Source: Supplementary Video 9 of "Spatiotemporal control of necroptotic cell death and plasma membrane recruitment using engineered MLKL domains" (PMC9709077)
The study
The authors fuse a fragment of human MLKL (residues 1-140), the protein that carries out necroptotic cell death, to CRY2olig, a plant photoreceptor variant that self-associates under blue light. They express the fusions in cultured human HEK293T cells and test how changes at the N-terminus of MLKL alter the behaviour of the protein and of the cells.

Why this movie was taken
It tests a version carrying a short SsrA peptide at the N-terminus, tagged with mCherry (SsrA-MLKL-CRY2olig-mCh). Single greyscale panel of live spinning-disc confocal imaging; the grey signal is mCherry fluorescence, showing where the fusion protein is. One cell fills most of the field. Blue light (488 nm) is given for 30 s at time 0 and again for 30 s at 17:30; after each, only mCherry is imaged, without blue light. The printed clock is read as min:s, from 00:00 to 34:30; "Stim" is printed on the first frame, at the start of stimulation. Frame spacing may not be uniform. No scale bar is visible in the two frames seen.

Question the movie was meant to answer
What, if anything, happens to the distribution of the fusion protein and to the cell during and after each of the two blue-light stimulations?

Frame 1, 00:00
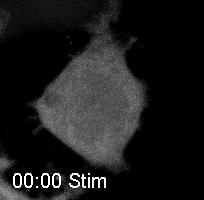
The cell is at rest, with its MLKL fusion still dispersed as blue light begins. In natural necroptosis, RIPK3 phosphorylates MLKL's pseudokinase domain, which frees the N-terminal four-helix bundle; MLKL then oligomerises, binds phosphoinositides at the plasma membrane and permeabilises it. Residues 1-140 keep that bundle and part of the brace but lack the pseudokinase domain, so CRY2olig takes over the trigger: blue light makes it self-associate, usually within seconds to minutes, and from other work the clusters dissolve over tens of minutes in the dark. The experiment asks whether a fusion carrying SsrA on MLKL's N-terminus, a region implicated in killing, still clusters, reaches the membrane or harms the cell, and whether a second pulse repeats the response.

Here mCherry fills the cytoplasm smoothly, with no obvious clusters and no bright rim at the plasma membrane, so the protein is probably mostly soluble, as monomers or assemblies too small to resolve. A broad, slightly dimmer central region is probably the nucleus, with some fusion inside it or in cytoplasm above and below. The cell is angular and spread, with thin protrusions and no large blebs, and it retains its fluorescence, which argues against gross rupture. Neighbouring cells show different signal levels, probably from uneven expression or focus.

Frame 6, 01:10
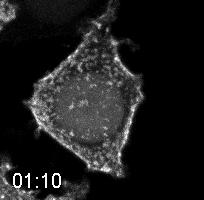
Blue light drives the MLKL fusion out of the cytosol and onto the plasma membrane, and into clusters, within seconds. By 00:10 mCherry already outlines the cell edge; fine puncta then multiply through the cytoplasm and coarsen by 00:40, with only modest change to 01:10, after the light is off. CRY2olig self-association probably gives the four-helix bundles enough combined avidity to hold lipid that single copies bind too weakly; in other work the human four-helix bundle alone does not kill cells unless it is forced to oligomerise (PMC6013482). SsrA therefore does not prevent membrane recruitment. The puncta could be free cytosolic clusters or protein on internal membranes.

The nucleus now stands out as a smooth disc because the cytosol between puncta falls to about 60% of the nuclear level while the nuclear signal barely changes, confirming that fusion was inside it. This pool stays largely diffuse, perhaps because it lacks accessible membrane or its oligomers are too small to resolve; the spots overlying it may lie on the nuclear envelope.

The cell edges become straighter, suggesting a mild cortical or adhesion change, but the area of the cell in section hardly changes, so this is reshaping rather than shrinkage. There is no swelling, blebbing or obvious loss of fluorescence. Neighbours also become granular.

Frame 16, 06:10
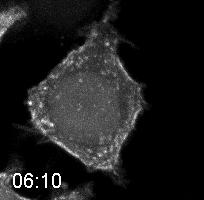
The MLKL fusion first keeps building up on the membrane in the dark, then begins to come off it and out of its clusters. The rim goes on strengthening until about 02:40, two minutes after the light, so oligomers already formed probably go on capturing copies or lipid. From about 03:40 the puncta thin out, those over the nucleus first, and the cytosol between them starts to refill; by 06:10 it has regained a little under half of what it lost, so the nucleus still shows, but less sharply. Bleaching alone would not refill the cytosol, and a neighbour also turns smooth, so a focus shift is an unlikely sole cause.

CRY2olig is probably reverting to its dark state. Losing only some contacts could drop the bundles below the avidity needed to hold lipid, which may explain release faster than the tens of minutes cited earlier. Much of the protein therefore seems bound reversibly rather than locked into the bilayer.

A patchy rim remains, along with coarse spots and a loop-like structure near one edge, perhaps larger oligomers, membrane folds or endosomes. The cell stays spread, with thin protrusions and no swelling, blebbing or rupture, so this brief recruitment has not visibly killed it.

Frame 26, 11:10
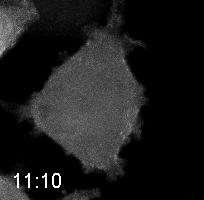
The MLKL fusion has now almost fully returned to solution, about ten minutes after the light went off. The release is staggered: the last spots over the nucleus are gone by about 06:40, while the rim and the clusters in the surrounding cytoplasm fade together, both roughly halved by about 07:00. The rim breaks into patches by 08:40, and these are nearly gone by 10:10. Copies in the rim may rebind neighbours and lipid before escaping, but the clusters near it disappear on the same schedule, so membrane need not be the whole explanation. Even the coarse spots and loop-like structure dissolve, which weakens my earlier idea of endosomal trapping and favours reversible assemblies; a few faint patches remain along one edge. The nucleus can hardly be told from the cytosol, so the released protein has refilled the cytoplasm around it.

As the protein leaves, the straight edges become ragged with small protrusions, perhaps because cortical tension or membrane constraint relaxes, though soluble fusion filling fine protrusions also makes them easier to see. The cell keeps its spread shape and soluble protein, so it has not ruptured; smaller ion leaks cannot be excluded.

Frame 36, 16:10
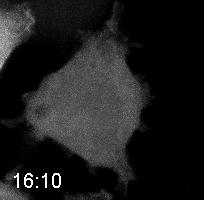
The MLKL fusion completes its return to solution, so the cell is essentially reset. The last patches along the cell margin persist faintly to about 12:40, are gone by about 13:40, and do not re-form by 16:10. This smooth state resembles the start and suggests that few large assemblies survive in the dark, although small oligomers or sparse membrane-bound copies would be invisible here.

The cell also keeps remodelling: its margins sprout and withdraw fine protrusions, one corner draws out into a tapering process, and the edge beside it becomes concave. Such activity probably reflects ongoing actin turnover and adhesion, and with the retained soluble protein it argues that the cell survived the first recruitment. A neighbour reshapes its edge too, so this motility need not be a response to MLKL. One round compartment near the cell edge excludes the fusion throughout, probably a vacuole or other large organelle. A similar dim patch already lay in this corner before any light, so it is probably an ordinary organelle rather than a product of the membrane binding.

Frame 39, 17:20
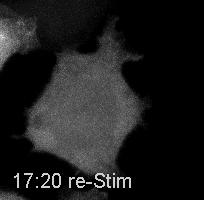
The MLKL fusion is still dispersed as the second pulse begins: mCherry stays smooth up to the "re-Stim" frame, with no puncta and no continuous rim. The cell therefore enters the repeat with a soluble pool, much like its starting state, and has kept its cytosolic protein since the first recruitment.

The cell changes little until 17:10, then by 17:20 it has a new broad corner, a thickened process, fewer ragged protrusions and smoother concave edges. Ten seconds is very fast for actin and adhesions to rebuild this much outline, and a neighbour is reshaped too. An unrecorded pause before the second acquisition, perhaps with some refocusing, seems likelier than an instant response to light, especially as the fusion has not yet clustered. The slightly stronger, diffuse signal near the excluded compartment is probably thicker cytoplasm rather than membrane-bound MLKL. There is no swelling, blebbing or rupture, so the remodelling looks like that of a living, adherent cell.

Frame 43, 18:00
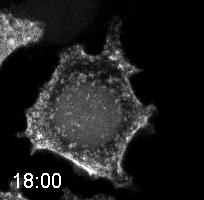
The second blue-light pulse drives the MLKL fusion back out of the cytosol about as fast as the first, so the protein released in the dark is still competent to self-associate and bind membrane. By 17:30 mCherry already lines the cell edge and the nucleus stands out beside depleted cytosol. The rim then sharpens, especially along the concave margins, while the cytoplasm goes from finely grainy to coarse puncta by 18:00. Membrane capture thus becomes visible before large clusters do, which suggests that small oligomers have enough avidity to bind and then grow or merge.

Some puncta near the margin look like tiny rings, hinting that part of the fusion coats vesicles, though rings this small are hard to resolve. The nuclear pool again stays mostly diffuse, with spots over it only at 18:00. The puncta and outline change abruptly after 17:50, perhaps across another pause or refocus. The cell's corners sharpen, but it shows no swelling, blebbing or rupture.

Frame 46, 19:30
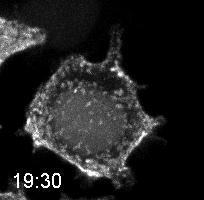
The MLKL fusion stays on the membrane and in clusters for about 90 s after the light goes off, as it did after the first pulse, so release has not visibly begun. The rim even strengthens slightly, brightest in patches along the margins. Cytosolic puncta rearrange between frames, but the cytosol around the nucleus stays depleted, and the nuclear pool remains mostly diffuse.

The clearest change is in cell shape. The cell becomes rounder in outline: its upper margin draws inward, the tapering process thins, and a pointed corner withdraws between 19:00 and 19:30, leaving a fine strand that resembles a retraction fibre. Concave edges straighten, repeating more strongly the mild change after the first pulse. The area in section falls by only a few percent, so the cell mainly redistributes its body rather than shrinking. Partial loss of adhesion or increased cortical contraction probably explains this; slight swelling from an ion leak could also push the concave edges outward. A faint thin sheet appears beside the pointed process on the opposite side from the withdrawn corner, so one margin can probably protrude while another retracts. The field drifts somewhat, but drift alone would not change the outline. Without ballooning, blebbing or loss of fluorescence, this is not evidence of necroptotic rupture.

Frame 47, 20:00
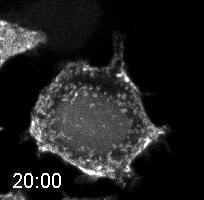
The MLKL fusion remains captured on the membrane two minutes after the second pulse, so most of its oligomers are still intact. The rim is at least as strong as before, brightest along the lower margins, and the cytosol beside the nucleus is still depleted between puncta. Spots over the nucleus are fewer and fainter. This was the first pool to fade after pulse one, so it could be an early sign of release, but a small focus change could also hide them.

A second round, fusion-free compartment with a granular border now stands out between the nucleus and the lower margin, well away from the one seen at the far corner before this pulse. It is probably a vacuole or large endosome, with clusters on or around its membrane; a dim spot was already there at 19:30, so it probably moved further into the optical section rather than formed in 30 s.

The cell body changes little beyond the drift of the field: the tapering process shortens slightly, the pointed corner stays withdrawn and a faint thin sheet persists beside the pointed process. There is no blebbing or rupture.

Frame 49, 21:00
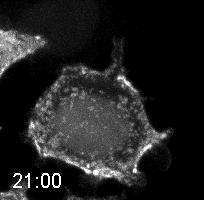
The cell is extending a thin lamella at its lower margin, while the MLKL fusion shows at most an early hint of release. Beside the concave margin, between the pointed process and the lower corner, the faint thin sheet widens, and by 20:30 its free edge shows as an arc that curls further round by 21:00. The sheet carries weak mCherry right across, stronger at its curved edge, and it grows from a sheet already beside the process rather than ballooning from the margin. A lamella with a folded or ruffled edge fits this better than a bleb, although a shallow bleb seen in section cannot be wholly excluded. The margin behind it bows inward and keeps its bright fusion-lined edge. The adjacent corner also spreads into a dim rounded lobe.

The rim peaks at about 20:30 and stays strong in patches three minutes after the light, whereas cytosolic puncta look somewhat softer, close to when they began dissolving after pulse one. The fusion-free compartment near the lower margin widens at 20:30, then loses its clear border, perhaps by moving out of the optical section. The cell keeps its fluorescence, so it has not grossly ruptured.

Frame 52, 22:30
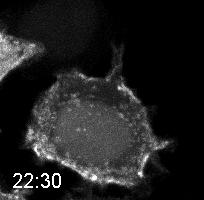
The MLKL fusion is now clearly beginning to leave its clusters, four and a half minutes after the second pulse, broadly on the schedule of the first release. From 21:30 the cytosolic puncta soften and thin, and by 22:30 few discrete spots remain on the side of the nucleus toward the pointed process. The rim breaks into patches and weakens along the upper margins, while the lower margin and the short concave edge stay bright, so this time the rim is holding on somewhat better than the clusters. The cytosol between clusters is still only about half as bright as the nucleus: it has not yet refilled, so the largest assemblies are loosening before much free protein builds up.

The thin lamella beside the pointed process persists and changes form. Its curved edge is still there at 21:30; by 22:00 it has opened into a fan of faint folds, with a dark gap between the sheet and the cell margin, and by 22:30 it has narrowed to a few ribs. The dim lobe at the corner flattens into a thin sheet. Fine protrusions appear along the nearby margin, much as the edge became ragged during the first release. The cell stays attached and fluorescent, without ballooning or rupture.

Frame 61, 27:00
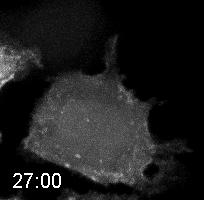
The MLKL fusion is now mostly back in solution, nine minutes after the second pulse, so release is reversible again. The cytosol begins to refill from about 23:30 and stays granular to about 24:30, then smooths until the nucleus stands out only weakly at 27:00. The rim fades in patches, with the segment near the upper process still bright at 26:00 and traces along the lower margin at 27:00. The rim declines at about the same pace as after pulse one, but the cytosol reaches the same degree of refilling two to three minutes later, possibly because more CRY2olig was activated or small oligomers persist; one cell cannot settle this.

Meanwhile the cell spreads again. The thin lamella beside the pointed process enlarges: by 24:30 it encloses a fusion-free gap against the cell margin, a second small gap appears by 25:00-25:30, and the sheet then roughly doubles in area, leaving one gap at 27:00. Its ribs and broad, flat growth are those of an actin-driven protrusion. A neighbour also extends a thin sheet, so release need not be the cause. No rupture is visible.

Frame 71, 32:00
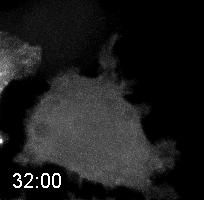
The MLKL fusion completes its second return to solution, so two rounds of recruitment have left no visible permanent assembly. The rim patch near the upper process fades by about 29:30. The lower-margin traces and last coarse spots shrink until about 31:30, leaving at most faint specks at 32:00, 14 minutes after the light. Smooth mCherry again hides the nucleus. The rim clears about as fast as after pulse one, but the cytosol still refills two to three minutes later, so slower loss of small oligomers remains possible. The dim, round compartment near the cell corner, which excluded the fusion before the second pulse, shows again as soluble fusion fills the cytosol around it.

As the rim disappears, the straight edges again give way to active margins. The lamella around the fusion-free gap breaks into ruffled lobes, while the opposite corner spreads a thin sheet from 28:00, then draws it back to a short lobe by 32:00. With these sheets the cell covers its largest area at about 31:00, roughly a tenth more than at 27:00. This repeat fits cortical relaxation, but ordinary actin turnover could also explain it. The cell remains spread, without visible rupture.

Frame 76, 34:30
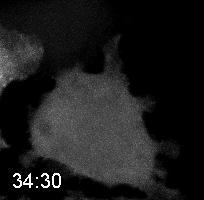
The MLKL fusion stays in solution to the end, about 16 minutes after the second pulse. The last faint specks disappear, and neither rim nor clusters return, so nothing visible keeps the fusion on the membrane without light. The compartment near the corner still excludes the soluble protein.

The cell keeps reworking its edge. The ruffled sheet near the lower corner narrows into a process by 33:30, then shortens to a dim lobe, while a small protrusion beside the compartment appears at 33:30 and has largely withdrawn by 34:30. The upper process persists on a broader base. This probably reflects actin turnover; a neighbour also rounds its pointed corner.

Two recruitments have thus been reversed without visible rupture. In the study's other movies, cells with MLKL(1-140) or FLAG-MLKL fusions are recruited as readily but round up within about 3-9 minutes of light, and take up nuclear dye from about 7-15 minutes. SsrA therefore permits clustering and membrane binding, and probably blocks a later step, such as bilayer insertion or pore formation. The light dose was probably not matched, since several of those movies image a green probe that itself needs blue light, and small ion leaks or later death cannot be excluded here.

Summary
CRY2olig acts as a light-driven substitute for the natural trigger of MLKL. Blue light makes the fusion self-associate, and the gathered four-helix bundles probably gain enough avidity to hold membrane lipid. In the dark CRY2olig probably reverts and the assemblies come apart. At 00:00 the fusion is smoothly dispersed in cytoplasm and nucleus. By 00:10 it lines the plasma membrane, by 00:40 coarse puncta fill the depleted cytosol, and the rim goes on strengthening to about 02:40. Release starts around 03:40: spots over the nucleus go first, rim and other clusters are both about halved by 07:00, patches last to about 10:10 and the last traces go by 13:40. The second pulse repeats this, with a rim at 17:30, coarse puncta by 18:00, clusters loosening from 21:30, the cytosol refilling from about 23:30, mostly refilled at 27:00, and only faint specks at 32:00. While the fusion is bound, the cell's edges straighten and its outline rounds, more strongly after pulse two, but its area in section changes by only about 5%. As the fusion leaves, the margins sprout protrusions and thin sheets. At 34:30 the cell is still attached and fluorescent.

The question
The movie answers the protein part clearly. Each pulse moves the fusion from solution to the plasma membrane and into clusters within seconds (00:10–00:40; 17:30–18:00), and each response reverses in the dark (03:40–13:40; 21:30–32:00).

It answers the cell part only partly. The outline rounds mildly and then becomes active again, but no frame shows ballooning, a convincing bleb or loss of fluorescence; the arc at 21:00 is the edge of a thin lamella that goes on growing to 27:00. SsrA therefore permits recruitment, and this cell survives both rounds without gross rupture. In the study's other movies, cells with MLKL(1-140) or FLAG-MLKL fusions round up within about 3–9 minutes of light and take up nuclear dye from about 7–15 minutes. This supports a block after membrane binding, but their light exposure was probably longer. Matched light, a dye-uptake assay in SsrA cells, more cells and longer follow-up would settle it.

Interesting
1. Recruitment and killing come apart. FLAG-MLKL also reaches the membrane within seconds, and in the study's calcium movie GCaMP6 rises from about 25–30 s and levels off near 65 s; here two recruitments, each held for minutes, leave the cell alive. A modified N-terminus may let bundles bind lipid without inserting. I am moderately sure, because light dose and expression may differ. Calcium imaging of SsrA cells, using a red-shifted sensor and a fusion carrying a different fluorophore, would test for a small leak.

2. The cell rounds while the fusion is bound (18:00–20:00) and protrudes as it leaves, although the lower lamella starts while the fusion is still bound. Bound oligomers might alter cortical tension, adhesion or ion leak. I have low confidence, because neighbours also move, the field drifts and the outline jumps near 17:20 and 17:50. Compare CRY2olig-mCherry alone and unstimulated cells, with actin, calcium and membrane-tension reporters.

3. The nuclear pool stays mostly diffuse and nearly constant in level while cytosolic protein forms puncta (01:10; 19:30). In other work CRY2olig clusters form in the nucleus as well as the cytoplasm (PMC5482817), so MLKL-driven membrane binding may help clusters grow in the cytoplasm. The contrast is clear, but the explanation is a guess, since nuclear oligomers may be too small to resolve. Imaging with endosome and ER markers, plus a lipid-binding-dead mutant, would help.

